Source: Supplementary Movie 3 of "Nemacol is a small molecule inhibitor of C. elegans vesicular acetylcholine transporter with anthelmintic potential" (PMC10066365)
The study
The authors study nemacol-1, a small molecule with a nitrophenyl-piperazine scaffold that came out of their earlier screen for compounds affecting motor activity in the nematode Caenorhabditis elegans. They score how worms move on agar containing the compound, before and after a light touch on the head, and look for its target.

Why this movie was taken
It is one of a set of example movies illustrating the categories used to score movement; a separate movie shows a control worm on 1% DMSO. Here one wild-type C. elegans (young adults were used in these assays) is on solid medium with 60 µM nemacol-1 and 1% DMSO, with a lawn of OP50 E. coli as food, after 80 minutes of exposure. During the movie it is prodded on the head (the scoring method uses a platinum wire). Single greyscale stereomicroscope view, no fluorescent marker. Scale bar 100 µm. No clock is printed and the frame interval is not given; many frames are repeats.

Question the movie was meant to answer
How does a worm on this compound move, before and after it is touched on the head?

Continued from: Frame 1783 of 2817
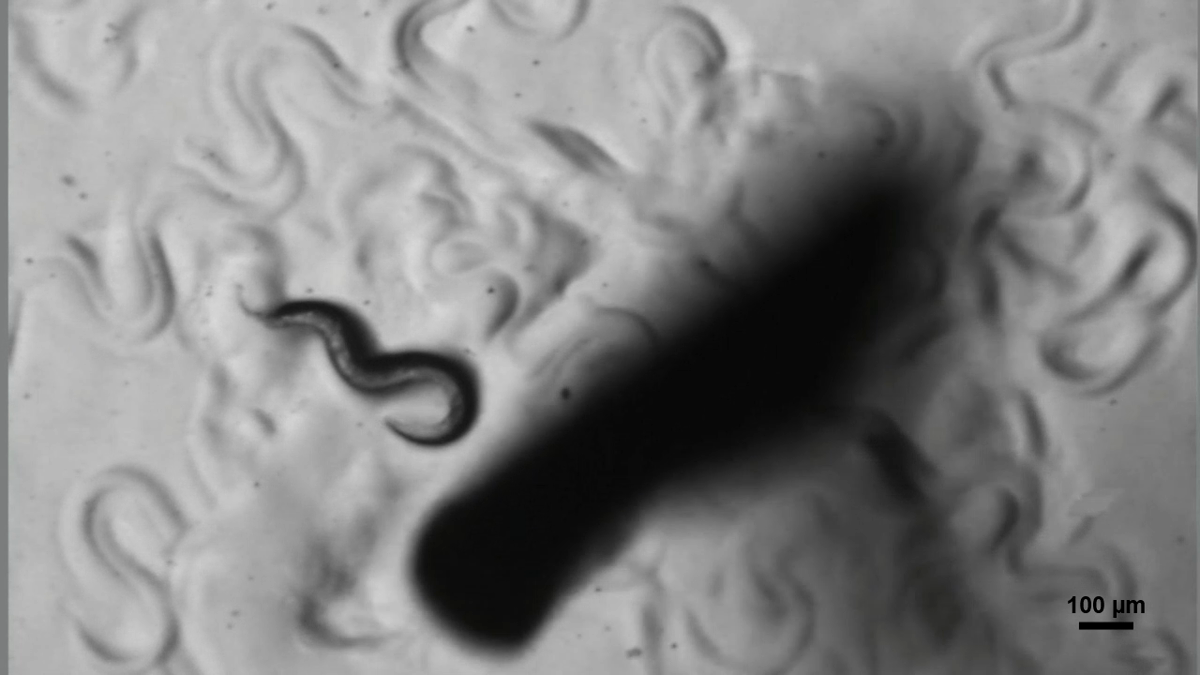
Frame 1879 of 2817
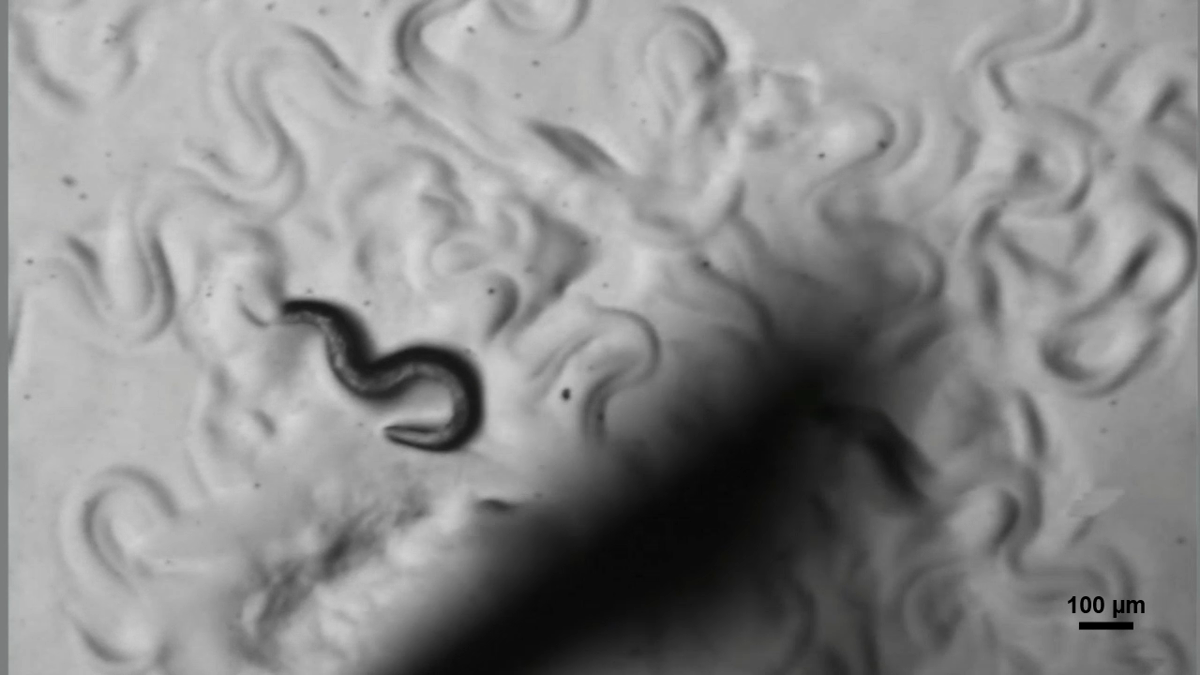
The worm still does not back away, although the tool now passes over its head three times, leaving it exposed in between. Agar bulges around the tool and the lawn is freshly scraped beside the head, so repeated contact is likely, though the touch itself is hidden. After the first pass, the curled head region is straighter near its tip, with a sharper corner behind it. After the later passes it is much the same. The tool may have pushed it into this shape, or head and neck muscles may have changed their drive.

The mid-body bends keep their form, but the tail tip withdraws headward by about 5% of a body length, the wrong direction for a reversal. It keeps sliding while the tool is clear of the head as well as during strokes, so this is probably a weak forward creep, perhaps with B-type drive, although dragging may add to it.

A missed touch is now less plausible, so touch-evoked backing is probably impaired. Because this worm backed earlier, complete loss of muscle contraction is unlikely, but these frames cannot separate faulty sensing from weakened command or motor drive.

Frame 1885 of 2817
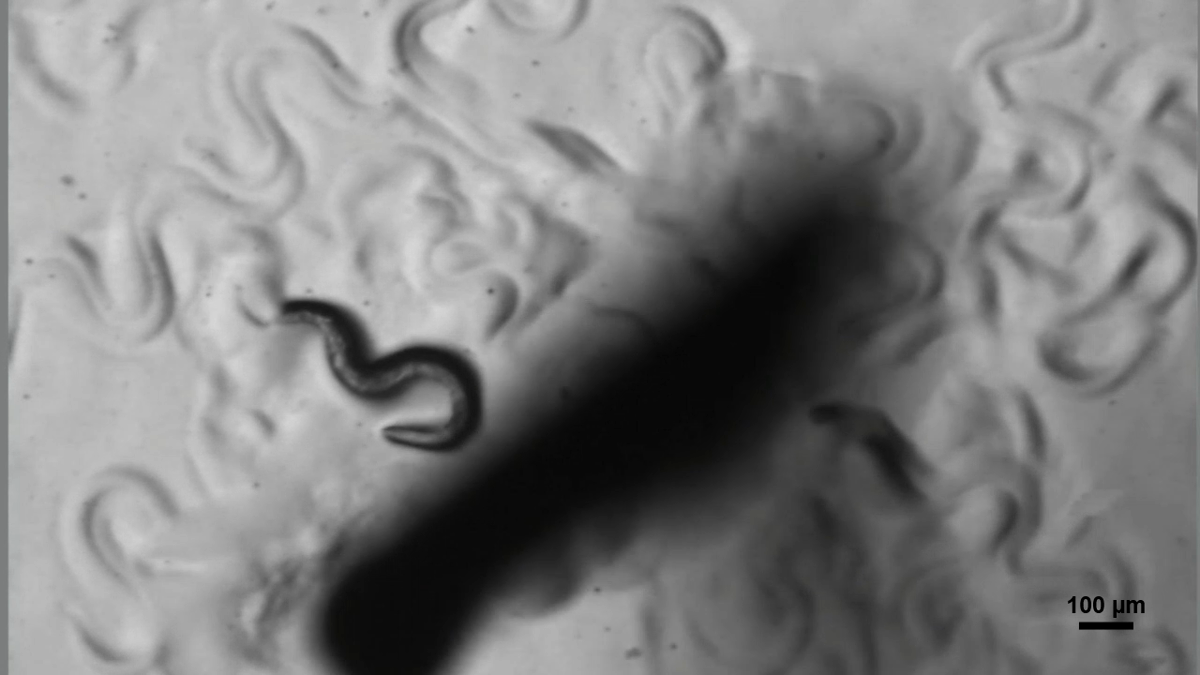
The worm keeps its posture as the tool is brought back alongside the curled head, and no reversal begins. Measured against the lawn marks, the mid-body bends and the fine tail tip stay where they were. The head hook keeps its corner and straight tip, with any shift too small to count as movement. The tool's side now lies next to the head with a narrow gap, so this particular stroke does not visibly touch the worm.

The interval is only a few frames long, so it adds little evidence that the touch response has failed. It does show that the head keeps its new shape with no tool visibly pressing on it. Either steady muscle tone or passive resting on the agar could hold it there. The body shows no wave that would signal A-type motor neurons being recruited, but a delayed response remains possible.

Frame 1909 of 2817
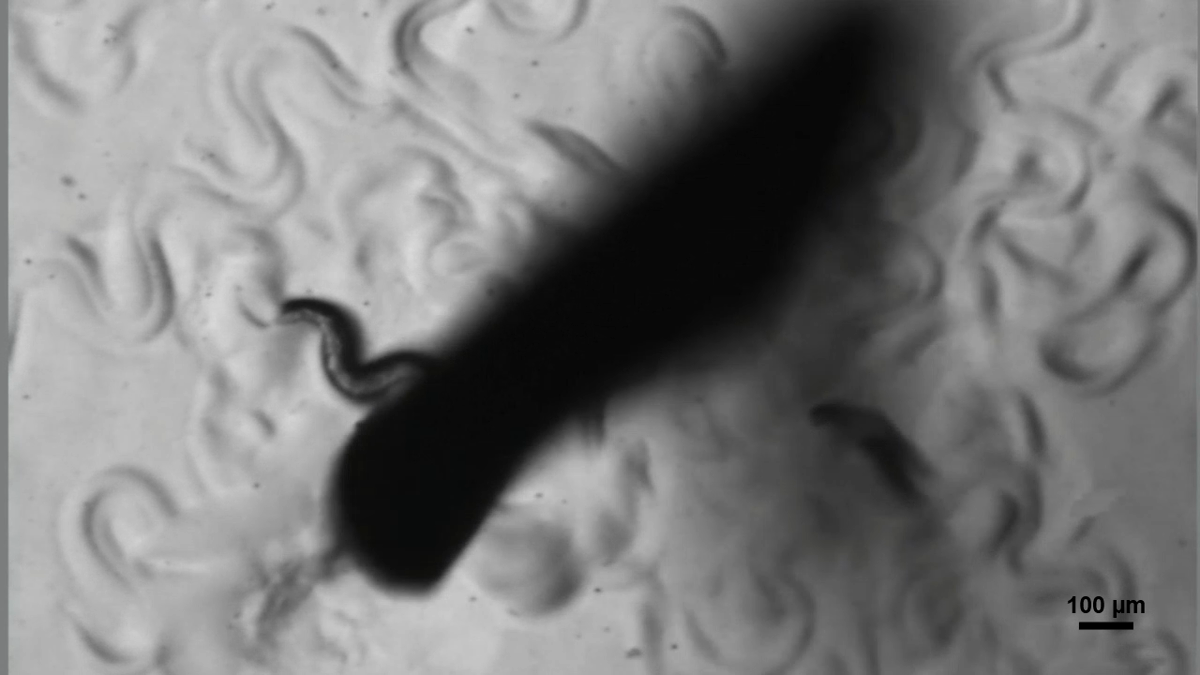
The worm still does not back away as the tool is swept over its curled head twice more, with a brief partial withdrawal between strokes. Part of the head tip reappears in that gap almost where it lay before, so the first stroke evokes no visible withdrawal. The tail stays in place and no new bend forms there, so A-type motor neurons are not visibly driving a reversal.

Late in the second stroke, the visible mid-body bend beside the tool sharpens and shifts slightly tailward. Because the tail does not advance and the change sits next to the tool, the worm is probably being pushed or pressed, though a first weak contraction hidden by the tool is possible.

The tool's side covers the head, so contact is likely but hidden and its strength is unknown. Repeated likely touches without backing strengthen the case for a weakened touch-evoked reversal, without locating the fault.

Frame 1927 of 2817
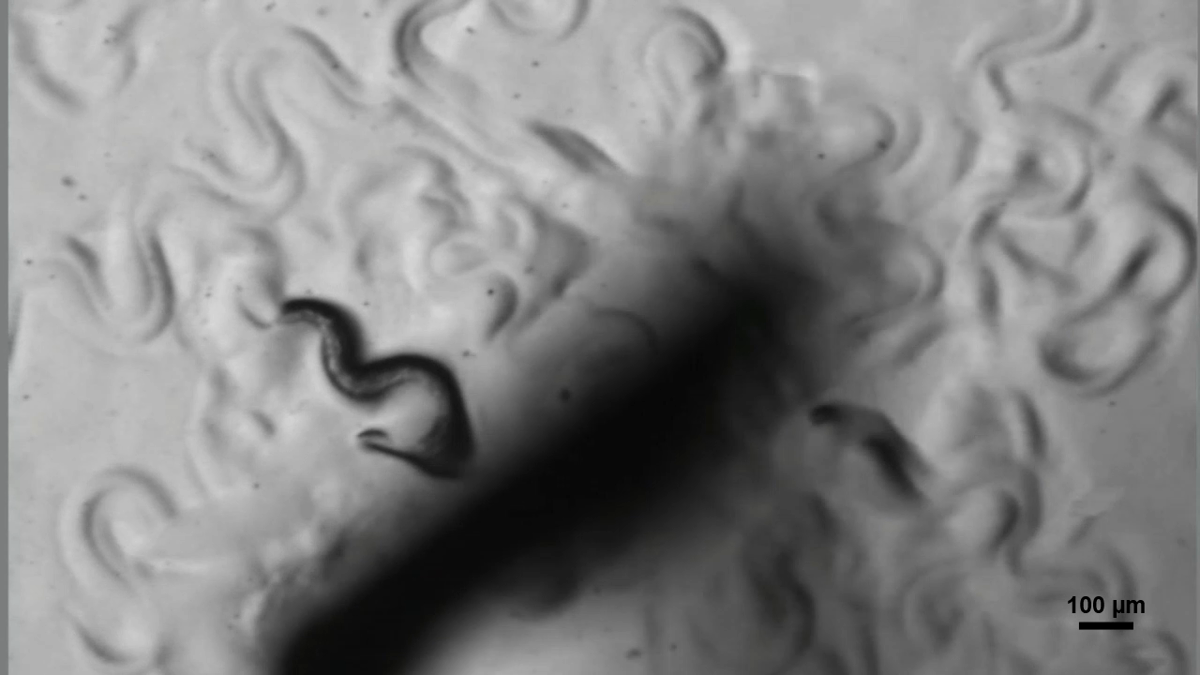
The worm still does not back away as the tool lifts off and slides clear of its head. The fine tail tip and the mid-body bends keep their places against the lawn marks, and the bend that sharpened beside the tool does not spread toward the other end, so it was more likely pressed into shape than the start of a backing wave.

The uncovered head is still curled inward but has been reshaped under the tool: the rounded hook is now an angular kink, the corner lies farther from the mid-body, and the tip points farther tailward with a small fold at its end. Once exposed, it does not move further. An abrupt kink of this kind fits a soft front end pushed by the tool better than a smooth bend made by its own muscles, although head and neck contraction under the tool is possible.

With the worm fully visible again, a reversal hidden behind the tool can be ruled out so far. Untreated worms usually back promptly after an effective head touch; a delayed response is still possible in this short interval.

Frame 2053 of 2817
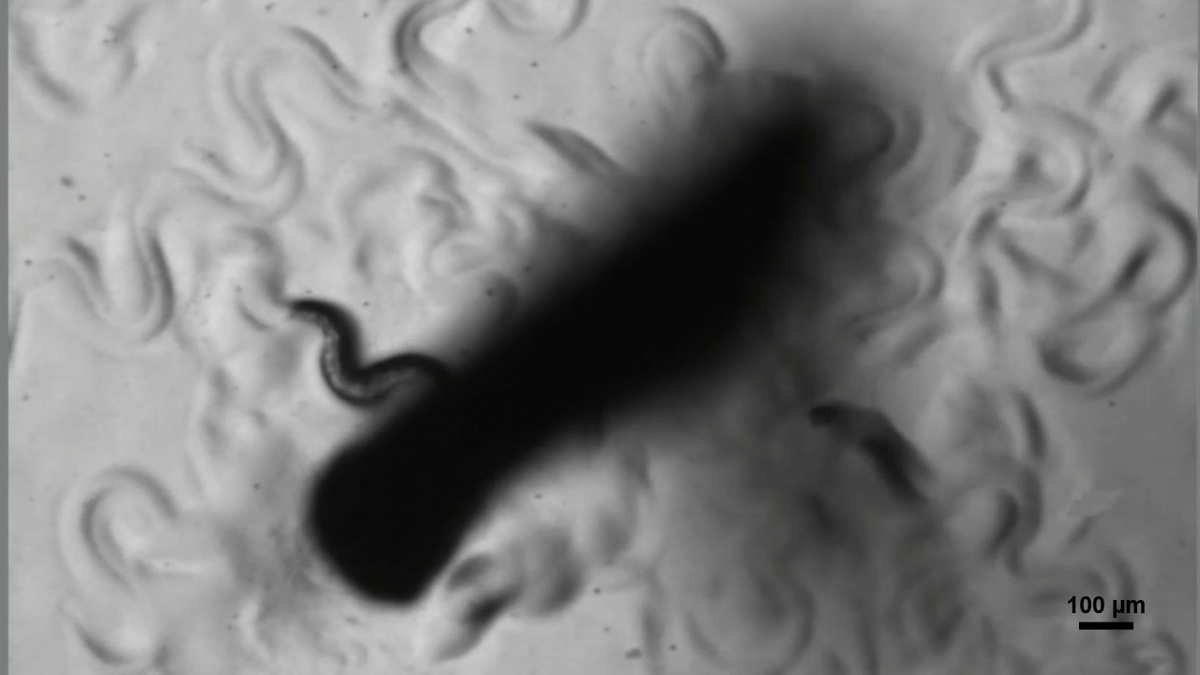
The worm still produces no reversal through at least two more strokes of the tool over its head, and a third now covers it. Each time the tool clears, the head is back in nearly the same inward curl. The mid-body bends keep their shape and no wave runs along them, so A-type motor neurons are not visibly driving backing. The tail end shows at most a slight headward shift, opposite to a reversal and more like dragging.

The head itself does change: after the strokes its end is more extended, then lies slightly farther from the mid-body, with the corner behind it less sharp. The steps follow strokes, so the tool probably rearranged it, though weak head or neck contraction is possible. A corner that yields this easily argues against rigid paralysis there.

Fresh scrapes beside the head make contact likely, still unseen. Repeated failure makes a merely delayed response less plausible and impaired touch-evoked backing more so, but the fault could be sensory, interneuronal or motor.

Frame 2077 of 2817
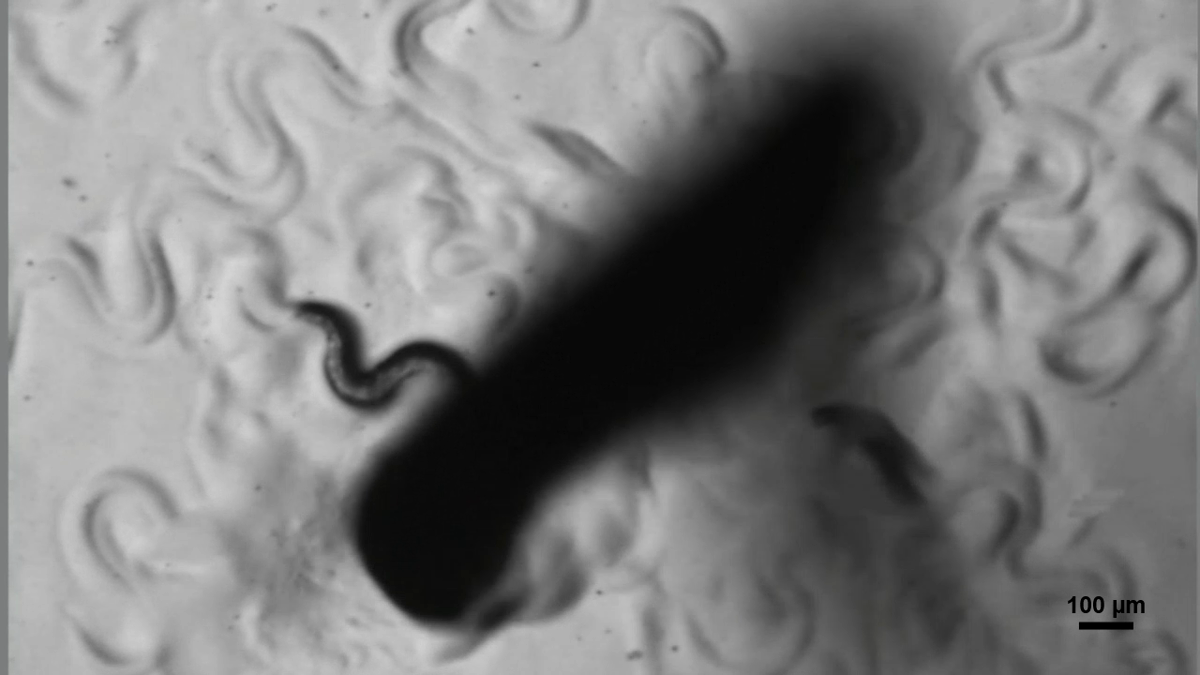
The worm still does not back away as the tool is worked back and forth over its head, so repeated likely contact continues to recruit no visible reversal. The fine tail tip does not move backward, and no new bend forms there, as it would if A-type motor neurons were starting a backing wave. If anything, the tail edges very slightly headward.

Late in the interval, the bend beside the tool arches a little more while the next bend toward the tail keeps its form. This local change accompanies the tool's strokes, so the worm is probably being pushed or dragged, though a weak contraction of muscle on the inner side of that bend cannot be excluded. The dark streaks beyond the tool's far edge are scrapes in the agar, not the head: similar streaks lay there while the head was still on the near side.

The head is hidden, so local withdrawal could be missed, but a coordinated body reversal would show. The site of the failure remains open.

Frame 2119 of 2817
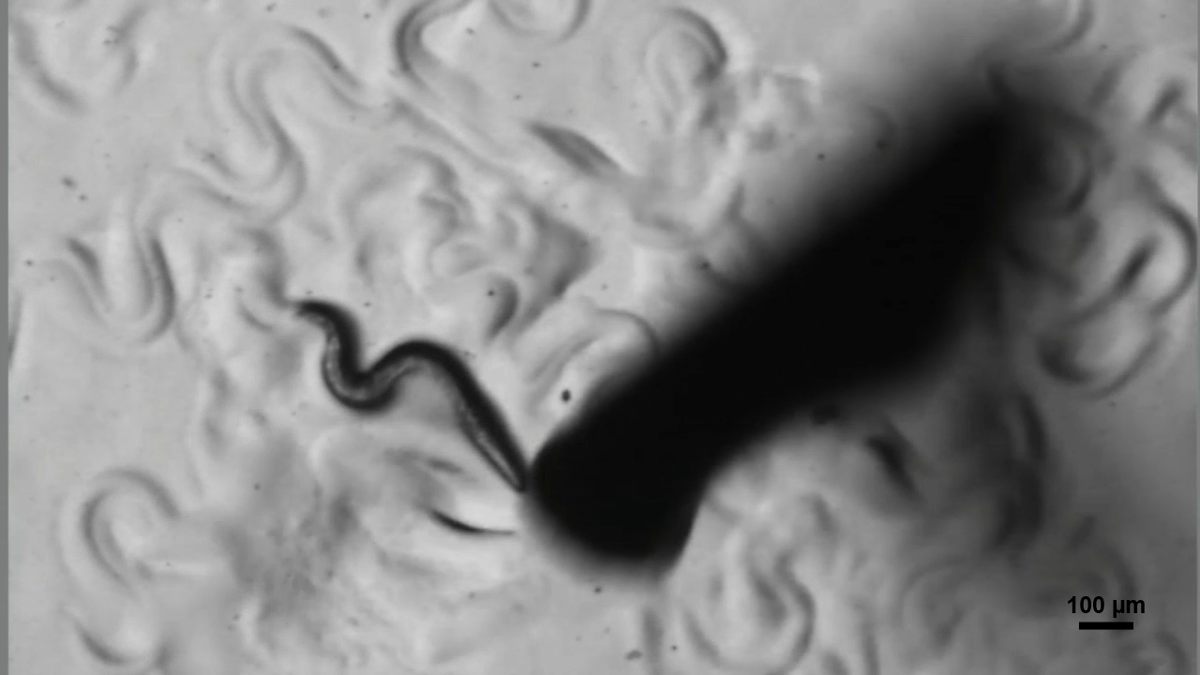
The worm still does not back away, even though its probable head end now meets the tool in plain view, the clearest sign so far that the prod reaches it. Whenever the tool clears part of the front body, the old inward hook is gone: the head and neck lie nearly straight, tapering toward the tool. After another stroke hides this region, it reappears swung farther outward, its tip against the tool's edge and the neighbouring bend opened wider.

The head ends up on the side the tool moves to, so it was probably pushed or dragged, perhaps held by a wet film, although active uncurling under the tool is possible. The front body's easy straightening argues further against rigid contraction there. The fine tail tip and nearest bends keep their places and no wave passes between them, so A-type motor drive is not visibly recruited. Touch-evoked backing looks impaired, but passive repositioning of the head cannot show whether sensing, command signalling or muscle is at fault.

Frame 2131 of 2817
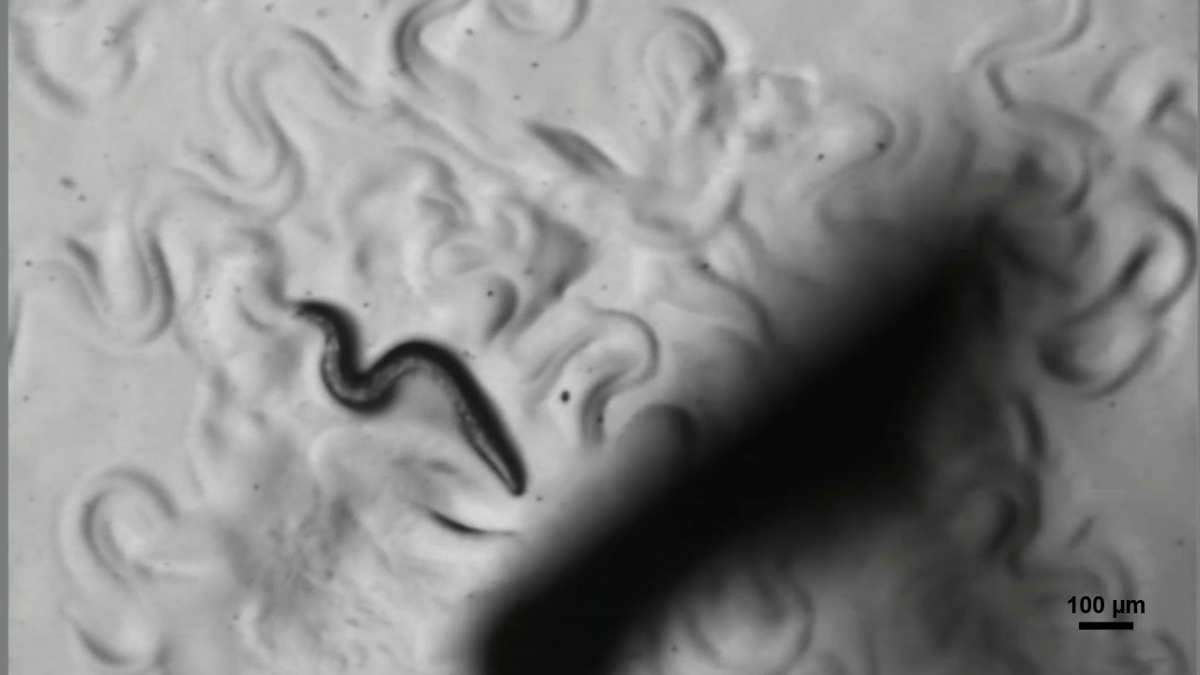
The worm stays still after the tool leaves its head, with neither a reversal nor a forward run. Its whole body is now exposed: the fine tail tip and both remaining bends keep their places against the lawn marks, so no wave signals A- or B-type motor drive, and no withdrawal is hidden behind the tool. The tool then swings past the head with a visible gap and out of focus, so that pass is probably not another touch.

The head and neck remain straight where the last stroke left them. They do not follow the departing tool, so any wet film is not holding them now, and they do not return to the inward hook. This weakens my earlier suggestion that steady muscle tone maintained the hook. Passive resting on the agar explains both postures more simply, although drive to those muscles may have changed. The interval is short, so a delayed response remains possible, and the site of the failure is still open.

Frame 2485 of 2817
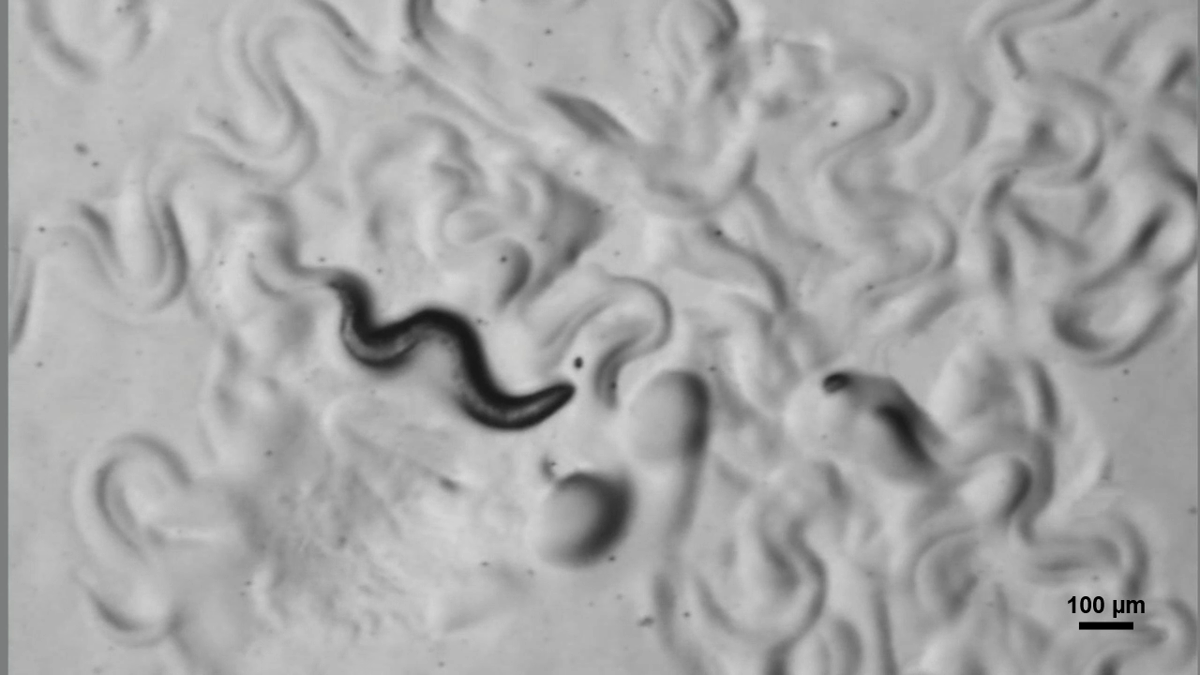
The worm meets the tool once more and still does not back away; it then bends its own head and neck after the tool has gone. Early in the interval the tool comes down at the straight head, its edge meeting and then covering the tip over several frames, and leaves a deep imprint in the agar. The head tip is drawn into the imprint's edge, but the tail does not move backward and no wave crosses the mid-body bends, so this last, well-placed prod recruits no visible A-type backing either.

Once the tool is gone, the straight front end pauses, then swings steadily away from the imprint, and a new bend forms just behind it. This bend stays almost fixed on the agar as the head curls past, while the tail tip slides headward by about 5% of a body length. That is the direction of forward crawling, probably with head motor neurons starting a bend and B-type neurons beginning to carry it back. The older bends hardly move, so no full wave has propagated and the tail's shift may partly be a pull from the new curvature.

Touch-evoked backing therefore looks impaired, while a slow, local motor output persists. This makes general muscle paralysis unlikely, but still cannot separate faulty sensing from weak command or A-type motor drive.

